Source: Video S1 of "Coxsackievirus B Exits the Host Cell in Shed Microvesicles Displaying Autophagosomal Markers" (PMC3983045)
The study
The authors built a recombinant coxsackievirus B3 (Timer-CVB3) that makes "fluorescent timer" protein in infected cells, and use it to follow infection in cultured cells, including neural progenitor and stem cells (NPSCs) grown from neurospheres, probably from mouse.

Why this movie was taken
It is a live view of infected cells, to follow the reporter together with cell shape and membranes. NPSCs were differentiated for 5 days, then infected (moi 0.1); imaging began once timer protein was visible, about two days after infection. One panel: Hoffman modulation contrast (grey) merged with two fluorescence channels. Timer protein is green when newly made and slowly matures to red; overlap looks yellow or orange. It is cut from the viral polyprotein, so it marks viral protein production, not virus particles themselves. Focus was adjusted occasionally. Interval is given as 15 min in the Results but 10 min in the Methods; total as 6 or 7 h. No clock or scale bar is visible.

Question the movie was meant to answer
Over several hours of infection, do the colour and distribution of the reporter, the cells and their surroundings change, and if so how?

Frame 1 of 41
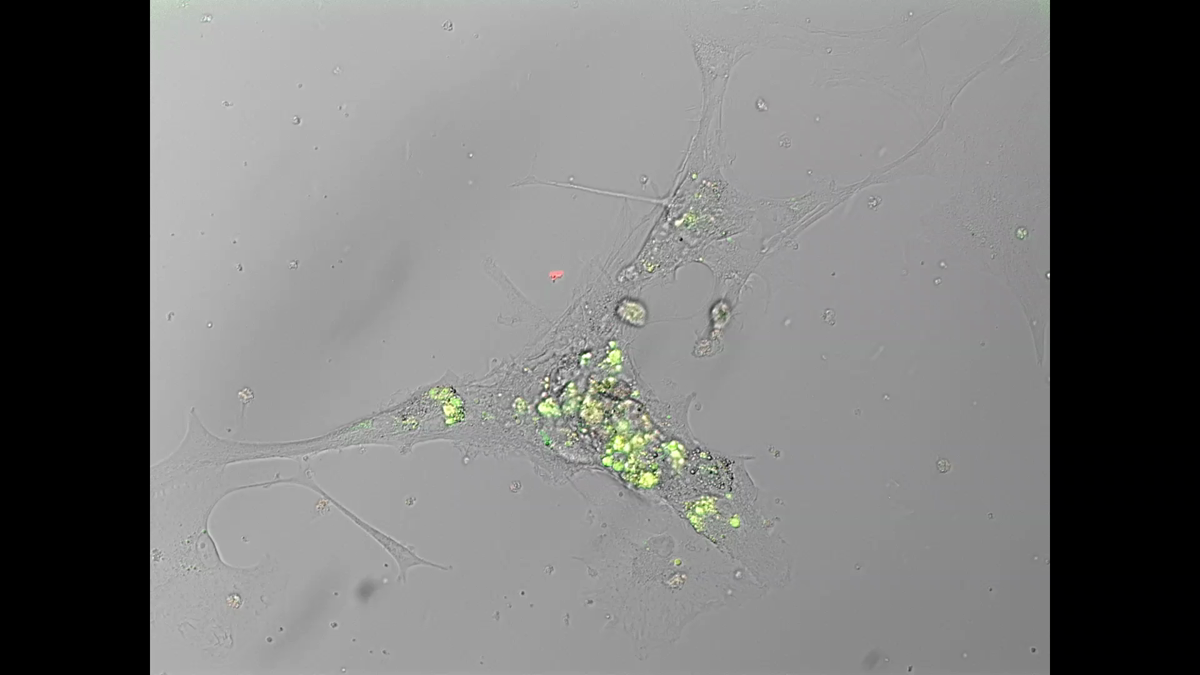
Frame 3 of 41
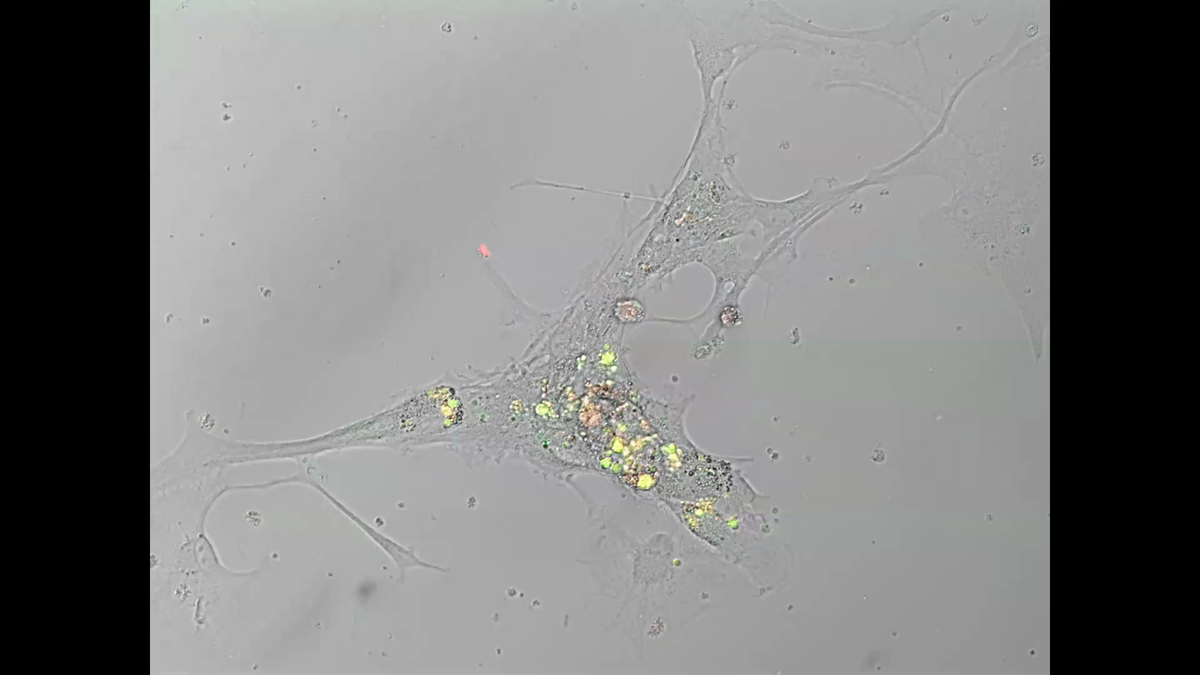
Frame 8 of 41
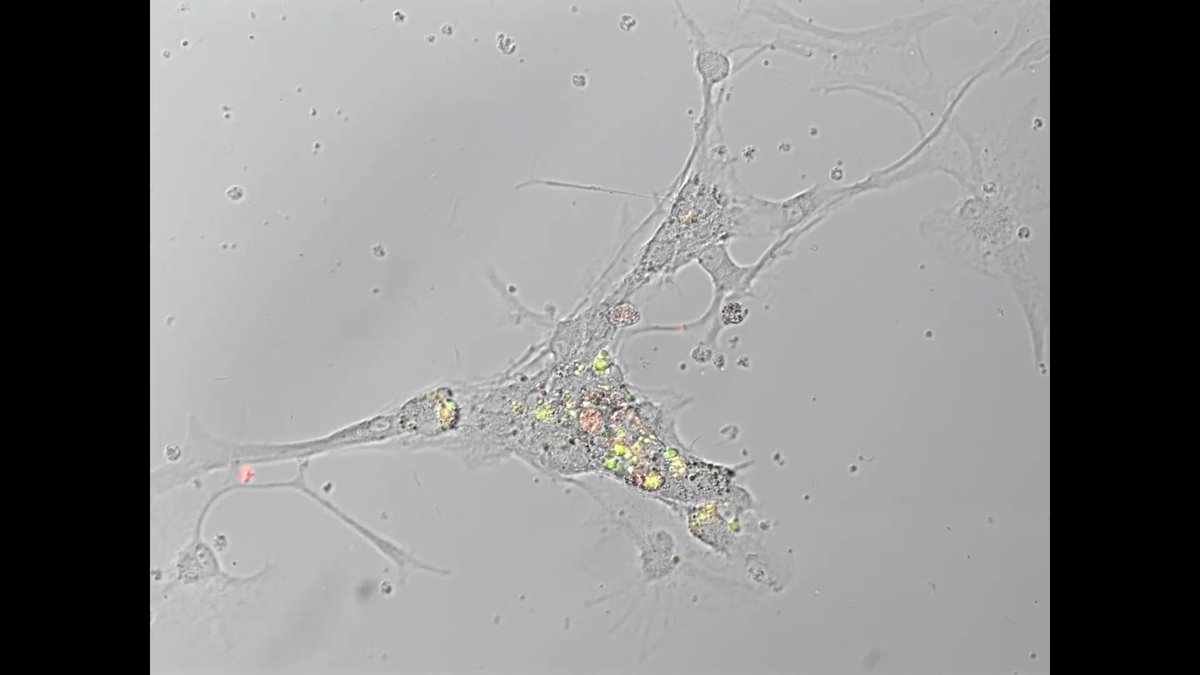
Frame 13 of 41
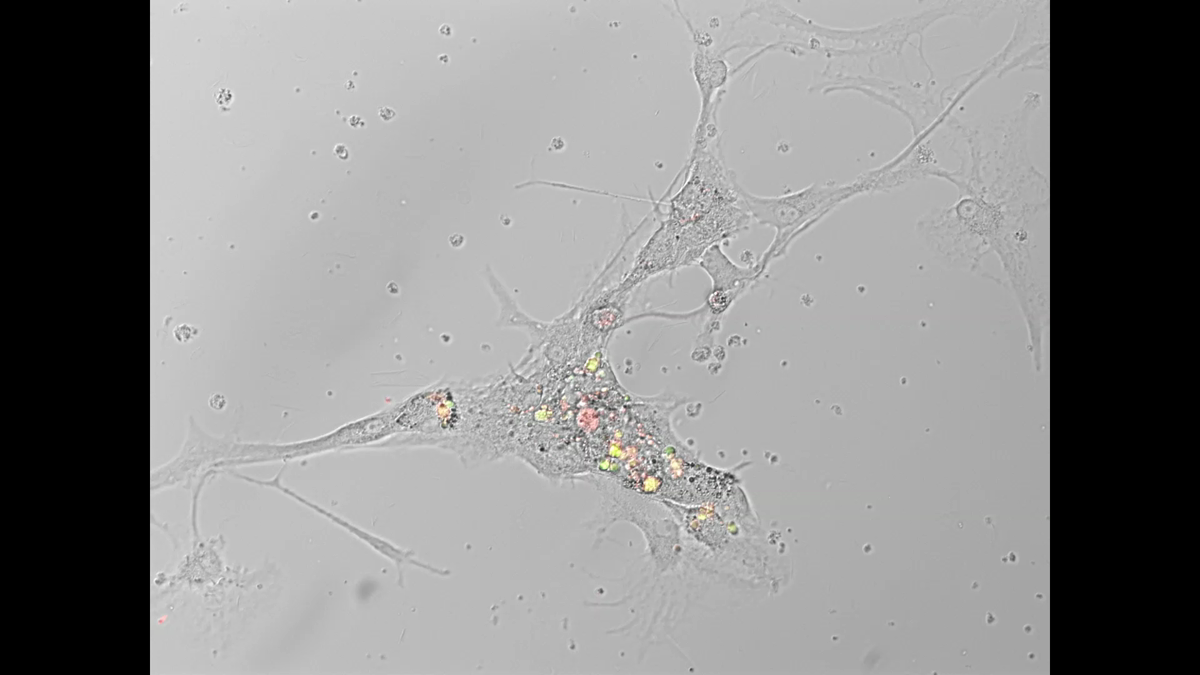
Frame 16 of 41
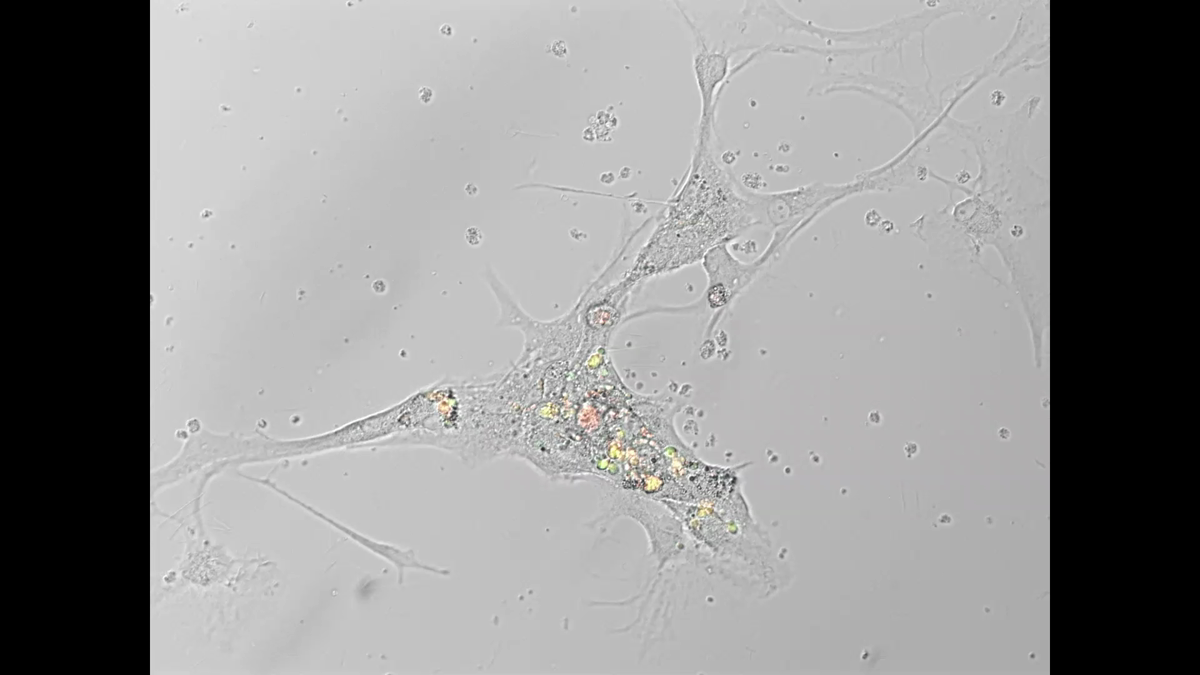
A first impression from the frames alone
Free-floating labelled bodies carry only matured timer, even when the cells are mostly young. Seen: in frames 1-2 the infected cells hold mainly young or mixed timer, yet the mobile particle near the thin process is already matured-only. Later mobile labelled bodies (frames 18, 22-29, 30, 35-36, 38-39) also show matured signal with no clear young signal. Exceptions are the two rounded bodies around the loop, which show young signal in frame 1 but touch cells. Known: timer maturation runs one way over hours. Inference: viral product outside cells is older than most product inside them. It may leave late, be packed selectively from old degradative or autophagy-related compartments, or simply age after release from cells that died or shed earlier. This is the most direct hint that old viral product leaves cells inside discrete bodies, although release was not seen.

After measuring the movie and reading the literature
Drifting red bodies are already-reported shed vesicles
A few bright particles drifting past virus-infected cells glow only in the "old protein" colour, which the authors already reported, but a few dim free bodies also show young protein at the start, and where the red particles come from cannot be told.

Three tests the claim needs cannot be run: an uninfected well, raw single-colour images and an independent movie. Videos S2-S4 enlarge this same recording. What follows is therefore about colour, not cause.

The film shows neural progenitor cells about two days after infection with a coxsackievirus carrying a green-to-red timer protein. The first reader noticed free-floating bodies that look red only while the cells are green or mixed, and suggested that old viral product leaves cells in discrete bodies.

The striking part is real. In frame 1 a detached body has a red excess of 94 and green of 5, while 0 of 2,116 strongly red cell pixels has a green/red ratio below 0.90. No displaced green image was found. A red-only body can be followed to frame 11, and others pass in frames 12-14, 18-29 and 35-39: 41 sightings in the 25 frames used for tracking, with repeats of the same body.

As a general rule it is weaker. In frame 1, 3 of 26 detected free bodies carry both colours under a strict cut (6 of 26 under a loose one), against 2 red-only and 14 colourless. Against my own reading, such mixed bodies are few, and none passes the strict cut in frames 4-10 or in the later frames checked (22, 36, 39). Green this weak would be hard to see later. The cells also redden: red-only pixels appear inside them from about frame 9-10, so late bodies are not clearly older than their neighbours.

Origin is unresolved. Successive red bodies lie closer than chance and tend to move down-left, as drift would, which is not significant by median step in frames 18-29 alone. Only 1 of 8 first sightings lies near the image edge; 2 of 8 lie about 40 pixels from cell signal. I therefore withdraw any general claim that they enter from outside the field. No exit from a cell was identified. Ageing after earlier release is the simplest reading; selective packing of old product, and red debris, both remain possible. A large red object in Fig 3A shows that such debris may occur in these cultures, which is inference.

The source paper already makes the point. It states that many vesicles contain matured rather than recent protein, marks red bodies in Fig 7, shows them in C2C12 cells and argues from colour for controlled release. It also warns of debris and mentions mixed vesicles as data not shown. What is left is a small measured caution from one compressed, merged recording.

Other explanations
(a) Selective packing of old product into autophagy-derived bodies, the authors' preferred reading; about 20%. For: LC3-II in purified vesicles; LC3-GFP with viral protein in free bodies (Fig 10); red-only cell compartments do appear from frame 9-10. Against: mixed free bodies in frame 1 (3 of 26); a cell-attached vesicle with green, red and 3A in Fig 9B.
(b) Red autofluorescent or dye-like debris; about 25% for the brightest particles. For: compact, irregular, green/red <=0.06, unlike any early cell pixel; red haloes beside small dark specks; a large red fibre-like object in Fig 3A; the authors concede some debris. Against: text says mock NPSCs gave no timer signal, in a different culture with few particles.
(c) Late release from the filmed cells of compartments that had already matured; about 10%. For: red-only compartments exist inside cells late, and 2 of 8 first sightings are about 40 px from cell signal. Against: no exit identified in the views.
(d) Channel offset through movement: disfavoured, no green ghost.
(e) Bleaching, focus or display loss of green: likely contributes later, cannot explain frames 1-2 where cell green is strong.

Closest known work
PMC3983045 (source, opened) is the nearest: same movie, same observation, same autophagy-release reading. Left as new: only a measured ratio and the note that 3 of 26 free bodies in frame 1 are mixed, itself foreshadowed by the "data not shown" sentence.
PMC10972887 (opened, review): CVB3 leaves in LC3-II-positive mitochondrial vesicles (it cites Sin 2017, which I did not open); no protein-age reading.
PMC12841461 (opened in part): CVB3 vesicles and capsaicin; no timer in the passages returned.
PMC11556312 (opened in part): timer-tagged UBL3, a vesicle-sorted protein, imaged inside cells; no virus.
PMC3485036 (title/abstract only): newly made insulin released preferentially, the opposite preference elsewhere.

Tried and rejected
Entry from outside the field: narrowed, since only 1 of 8 first sightings lies near the edge. Display level driving the share of red bodies: rho 0.38 (p 0.014) over frames, but 0.04 frame to frame, and median body red shows no relation (-0.02) and a negative frame-to-frame one (-0.33, p 0.04), so not established. Displaced green image of the fast body: none. Independent repeats: other movies are enlargements. Red body emerging from a cell: none identified. First matching script failed, rerun.

